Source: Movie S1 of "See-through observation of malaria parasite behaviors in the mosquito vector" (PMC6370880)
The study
The authors chemically clear whole Anopheles stephensi mosquitoes so that fluorescent rodent malaria parasites (Plasmodium berghei) can be imaged inside them without dissection. For this they made a double-marker parasite line, 28R/GTA.

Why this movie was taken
It is part of the description of the 28R/GTA line, outside the mosquito. Green is mNeonGreen fused to tubulin α under the tubulin α promoter, a marker for male gametes and asexual blood-stage parasites; the line also carries red mRuby2 under the P28 promoter for female gametes, but only green is seen in the frames supplied. Infected mouse blood was diluted in gametogenesis-inducing medium at 21 °C and mature male gametes were filmed live by fluorescence microscopy with a high-sensitivity camera. The paper does not say what the large bright green body is. Single panel; printed clock 0 to 7.477 s, 300 frames (about 25 ms apart if evenly spaced). Scale bar 10 µm.

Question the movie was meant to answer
What can be seen of live male gametes with this green marker, and how do their shape and position behave over a few seconds?

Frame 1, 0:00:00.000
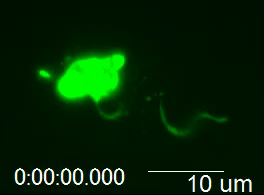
The male gamete of *Plasmodium* is little more than a swimming flagellum: a plasma membrane around one axoneme and a slender condensed nucleus. From other work, a male gametocyte taken up by a mosquito senses cooling and chemical cues, replicates its DNA three times within minutes, assembles up to eight axonemes in its cytoplasm and throws them out as gametes (exflagellation). Dynein-driven sliding of axonemal microtubules then bends each gamete, which must find and fertilise a female. Here medium at 21 °C supplies the trigger, and mNeonGreen-tubulin α marks the microtubule protein, so the movie can test how a gamete's shape and position change over seconds.

Gametes have already formed. To one side of the large body, a slender filament lies in an S-shaped curve about 13 µm long, the size expected of one male gamete; its dim middle probably dips out of focus, though two overlapping gametes are possible. A second, fainter filament curls from a pointed corner of the body, either still attached or merely lying against it. The body, about 9 µm across, is saturated, hiding its interior; it is probably an exflagellating gametocyte or its residual cytoplasm rich in tubulin, perhaps clumped with other cells. The short bright piece on its far side could be part of another gamete. One frame cannot show beating.

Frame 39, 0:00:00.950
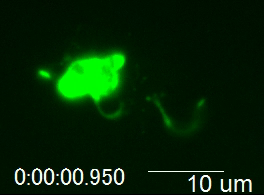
The free male gamete is alive and bending: over about a second its S-shape becomes a U. The reverse bend at the end far from the large body runs outward and flattens, covering nearly 3 µm of the gamete in the first 0.6 s; that end then swings up and inward, about 4 µm in all. The main bend also slips about 1.5 µm outward along the gamete while staying almost in place. Only late does the near limb straighten and tilt toward the body.

The brightest speck, the large body and the curled filament hold still, arguing against flow or stage drift; a tiny speck by the near tip merely wobbles by about half a micrometre, probably Brownian motion or stirring by the gamete. The likely cause of bending is dynein sliding doublets unequally along the axoneme, pushing the reverse bend off the far end, though rolling could contribute. The dim stretch shifts and remains faintly continuous, favouring one gamete bending through the focal plane over two overlapping ones. The bright spot on the near limb could be a segment seen partly end-on.

The filament against the body keeps its curl, so it is not visibly beating, whether attached, stuck or inactive.

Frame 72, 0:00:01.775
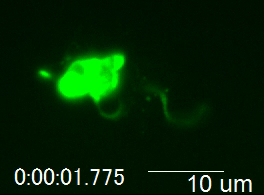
The free gamete now raises a second bend, this time at the end nearer the large body. Within about 0.3 s of the last frame the tip of the straight near limb starts to curl over. By 1.775 s it points toward the body and the curl has tightened into a shoulder, so the U has become an S again, with its reverse bend at the opposite end. The main bend meanwhile shallows and shifts about 1 µm, gradually.

The earlier reverse bend vanished at the far end and the new one arose at the near end, which fits waves travelling from near to far. Probably dynein activity switches sides along the axoneme, but rolling of a curved gamete could mimic part of this. Both ends blur, the far one from about 1.2 s, suggesting they leave focus in a three-dimensional beat. The near limb's bright spot spreads and disappears, so it is unlikely to be a fixed structure.

A speck by the near tip stays put as the tip passes it and moves about 1.5 µm toward the body, while the far end holds. Since the start both ends have come 2 to 3 µm closer to the body, so some net travel is building up, though bending accounts for part of it. The curled filament does not beat.

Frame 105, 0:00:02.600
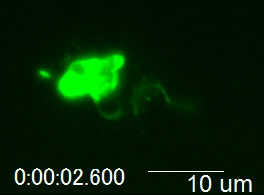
The free gamete slides toward the large body, near end first, passing through its own bend. The new near-end bend grows into a broad arch whose place along the gamete shifts more than 3 µm toward the far end, while in space the arch shifts by little more than 1 µm. The old main bend flattens. This is what waves running backward and pushing on the medium would produce.

The reversal is quick. By about 2.1 s the main bend has lifted by at least 1 µm, and by 2.2 s the near limb, blurred before, is in focus and hangs down beside the curled filament. It then moves inward more slowly, pulling away from that filament without moving it.

The far end draws in by about 1 µm and the middle of the gamete shifts about 2 µm toward the body, the largest advance so far. About 1 µm of the apparent gain is hidden length returning to focus, so the true advance is somewhat smaller, and the push itself is inferred from the motion.

The large body and the curled filament remain inactive, so the motion belongs to the free gamete.

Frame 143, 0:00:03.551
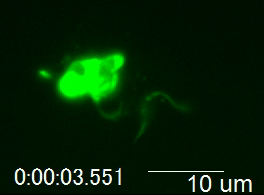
The free gamete passes its arch farther toward the far end and starts the opposite bend at its near tip, supporting waves that begin at the near end. Over about a second the arch moves roughly 2 µm along the gamete and narrows: the near limb lengthens while the far limb shortens, with visible length staying about 12 µm. Probably dynein activity is again switching sides near the tip.

The near tip first extends about 3 µm, mostly by 3.1 s, some of it hidden length entering focus. The near limb then shifts inward more slowly and its tip flares back outward, while the arch sinks about 1 µm. The far end sharpens, drawing in about 1 µm. This strengthens the case for near-end-first movement, though sideways sweep contributes.

The gamete crosses one speck without moving it, so the bright spot there now is not part of its axoneme. The curled filament still does not beat.

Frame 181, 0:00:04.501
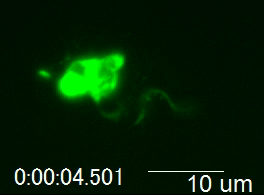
The free gamete draws its near end back up, undoing most of the reach it made a second earlier, so its advance toward the body stalls. The tip flares toward the curled filament and rises about 2 µm, nearly all by 4.03 s. It then stops rising and swings partly back inward by 4.5 s. From about 4.1 s the gamete changes shape much more slowly.

The arch tightens and lifts only about 0.3 µm, staying almost fixed beside a stationary speck while a second, smaller speck beneath it wobbles. The far limb steepens and turns into a faint, reversed tail whose visible end reaches back out by roughly half a micrometre. Opposite bends now occupy different stretches of one axoneme, as unequal dynein sliding would produce. The arch lies about 2 µm closer to the near tip than before although it has hardly moved in space, so the gamete has probably slipped a little backward through its own bend. Rolling or tilt that hides some of the near limb could explain the rest.

The curled filament's free arm looks fainter, mainly from gradual fading and perhaps slight defocus, but its curve persists without a clear beat.

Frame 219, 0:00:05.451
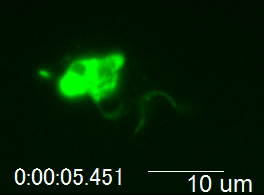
The free gamete keeps its S-shape and reshapes slowly until about 5.3 s. The near limb swings slightly inward by about 4.83 s, then flares out again. Meanwhile its tip reaches 1 to 1.5 µm away from the arch, mostly in small, gradual steps. The arch barely moves in space but shifts about 1 µm toward the far end along the gamete, and the faint reversed tail draws in by nearly 1 µm. The gamete therefore probably creeps near end first through its bend, recovering the slip of the previous second, although tilting of the blurred tail out of focus could contribute.

Both limbs still hold opposite bends, so the axoneme stays bent while its waves advance little. *Plasmodium* male gametes are reported to beat fast, about five waves per second, or slowly, about one, and forward movement depends on the fast beat (PMC4150949). This gamete, which has started new near-end bends only about every two seconds, is at or below the slow mode throughout. Low glycolytic energy supply favours slow beating in that study; light damage or contact with the glass are other guesses. Only back-and-forth movement results here.

The curled filament's free arm keeps the same curve and does not beat.

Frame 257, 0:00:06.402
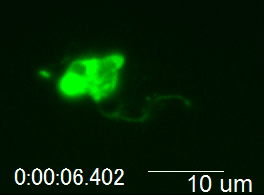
The free gamete leaves its slow phase and beats vigorously again, so the pause was temporary and permanent energy loss now looks less likely. Its near end first flares toward the body until about 5.9 s and hesitates. After about 6.1 s it sweeps up roughly 2.5 µm in a third of a second, turning the flare into a deep trough.

Meanwhile the old arch flattens and its crest moves about 2 µm toward the far end, leaving the fixed specks behind, while the far end returns to focus. A new bend growing near the body as the older one moves away again supports near-to-far waves, probably from dynein activity switching sides along the axoneme. The ends spread apart, so this is reshaping more than clear swimming.

By 6.4 s the near tip meets or crosses the curled filament. Their apparent continuity could be contact or simple overlap at different depths; the filament largely keeps its curve, so nothing yet shows attachment or pulling.

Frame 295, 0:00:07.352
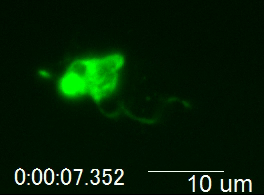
The free gamete sends its trough along the axoneme, the clearest sign yet that waves start at the end nearer the body and run outward. The trough moves about 1.5 µm toward the far end, mostly by 7.03 s, then nearly stops. The near end rises well over 1 µm, most of it by about 6.9 s, peaks near 7.1 s and then sinks back by about half a micrometre. The old arch is squeezed into a shorter stretch beside a far end that barely shifts. Probably dynein-driven sliding is spreading from segment to segment; the dim join between trough and arch suggests a limb tilting out of focus.

The near tip slides up past the curled filament's free arm, leaving a sharp cusp between them. That filament keeps its curl, so they look like separate structures that overlap or touch lightly, with no sign of pulling.

This wave brings almost no travel: the middle and far end of the gamete hold position while the bend runs outward. That differs from the first few seconds, when the gamete slid about 4 µm toward the body through a nearly stationary arch. Slow beating, contact with glass or an obstacle at the near tip could explain the slipping; these frames cannot decide.

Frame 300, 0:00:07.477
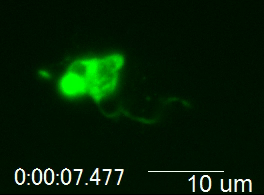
The free gamete barely changes in this last eighth of a second: its trough and far end hold position, so the bend that was travelling outward has stalled. Only the limb nearer the body moves. It straightens slightly and its visible tip settles by a few tenths of a micrometre, continuing the descent that began at about 7.1 s. The near end may be starting to bend back the other way, though a slight tilt would look similar. The arch's near side shows a little more length, probably returning to focus.

The curled filament keeps its shape beneath the tip, so contact still transmits no visible pull.

Overall, tubulin-labelled axonemes let this gamete's bends be followed live. It reshapes over seconds, in uneven bursts and pauses, with bends starting at the end nearer the body and running outward. It finishes about 4 to 5 µm closer to the body than it began, but nearly all of that travel came in the first three seconds or so; later bending moved it little. Why the same axoneme advanced early and then slipped, this movie cannot settle.

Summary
A *Plasmodium* male gamete is essentially one axoneme with a nucleus wound around it (PMC10719364), bent by dynein-driven microtubule sliding (known from other work). Gametes had already formed at 0 s, so exflagellation itself is not shown. One free gamete, 12 to 13 µm long in view, changed from an S to a U by 0.95 s as its bends ran outward. It regained an S by 1.775 s with a new bend at the end nearer the large body. That bend grew into an arch that shifted outward along the gamete by 3.55 s while almost fixed in space, so the gamete slid through it toward the body. The near end then drew back, and reshaping was slow from about 4.1 to 5.3 s. A flare at the near end deepened into a trough by 6.4 s, ran outward and stalled by 7.48 s.

Compared with a fixed speck and the body, both ends finished about 5 µm closer to the body. The curled filament did not visibly beat. The signal faded gradually, probably from bleaching, revealing structure inside the body.

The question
The movie answers partly. Tubulin-mNeonGreen shows a live male gamete as a slender filament whose bends can be followed: S at 0 s, U at 0.95 s, reversed S at 1.775 s, arch at 4.501 s, trough plus arch at 6.402 s. Its position also changes: the middle of the gamete shifts about 4 µm toward the body, near end first. Nearly all of this comes by 2.6 s, roughly 1.4 µm/s, part of it from bending; afterwards it stays within about 1 µm along that direction. Because the brightest speck and the body stay put, stage drift is unlikely. Defocus hides parts of the gamete, so true length, three-dimensional beating and rolling remain unresolved. One active gamete cannot represent the population, and fertilisation is not tested.

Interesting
1. Bends start at the leading end and travel backward. While the gamete advances, its arch stays nearly fixed in space, as if gripping the medium; the last wave instead runs outward without moving the gamete. The leading end may be the basal-body end, which emerges first in exflagellation (PMC10719364). Confidence is moderate, since rolling could mimic waves. Fast three-dimensional imaging with a labelled basal body would test it.

2. The whole recording is slow. Only two bends clearly start at the near end in 7.5 s, below even the published slow beat of about one wave per second; the fast beat, about five, is needed for forward movement (PMC4150949). Within this, reshaping nearly stops from about 4.1 to 5.3 s, then resumes. Low glycolytic energy, light damage or brief contact with glass could be responsible. I am confident of the slowing, unsure of the cause. Many gametes could be filmed in deep chambers at varied light doses, glucose levels and viscosities.

3. As the body dims, a round bright lobe, a dark pocket and uneven texture emerge. It may be several clumped cells or one gametocyte with organelles excluding tubulin, and the unbeating curled filament could be an incompletely released gamete. Confidence is low. Membrane and DNA dyes with confocal or electron microscopy would count cells and nuclei and show whether the filament is attached.

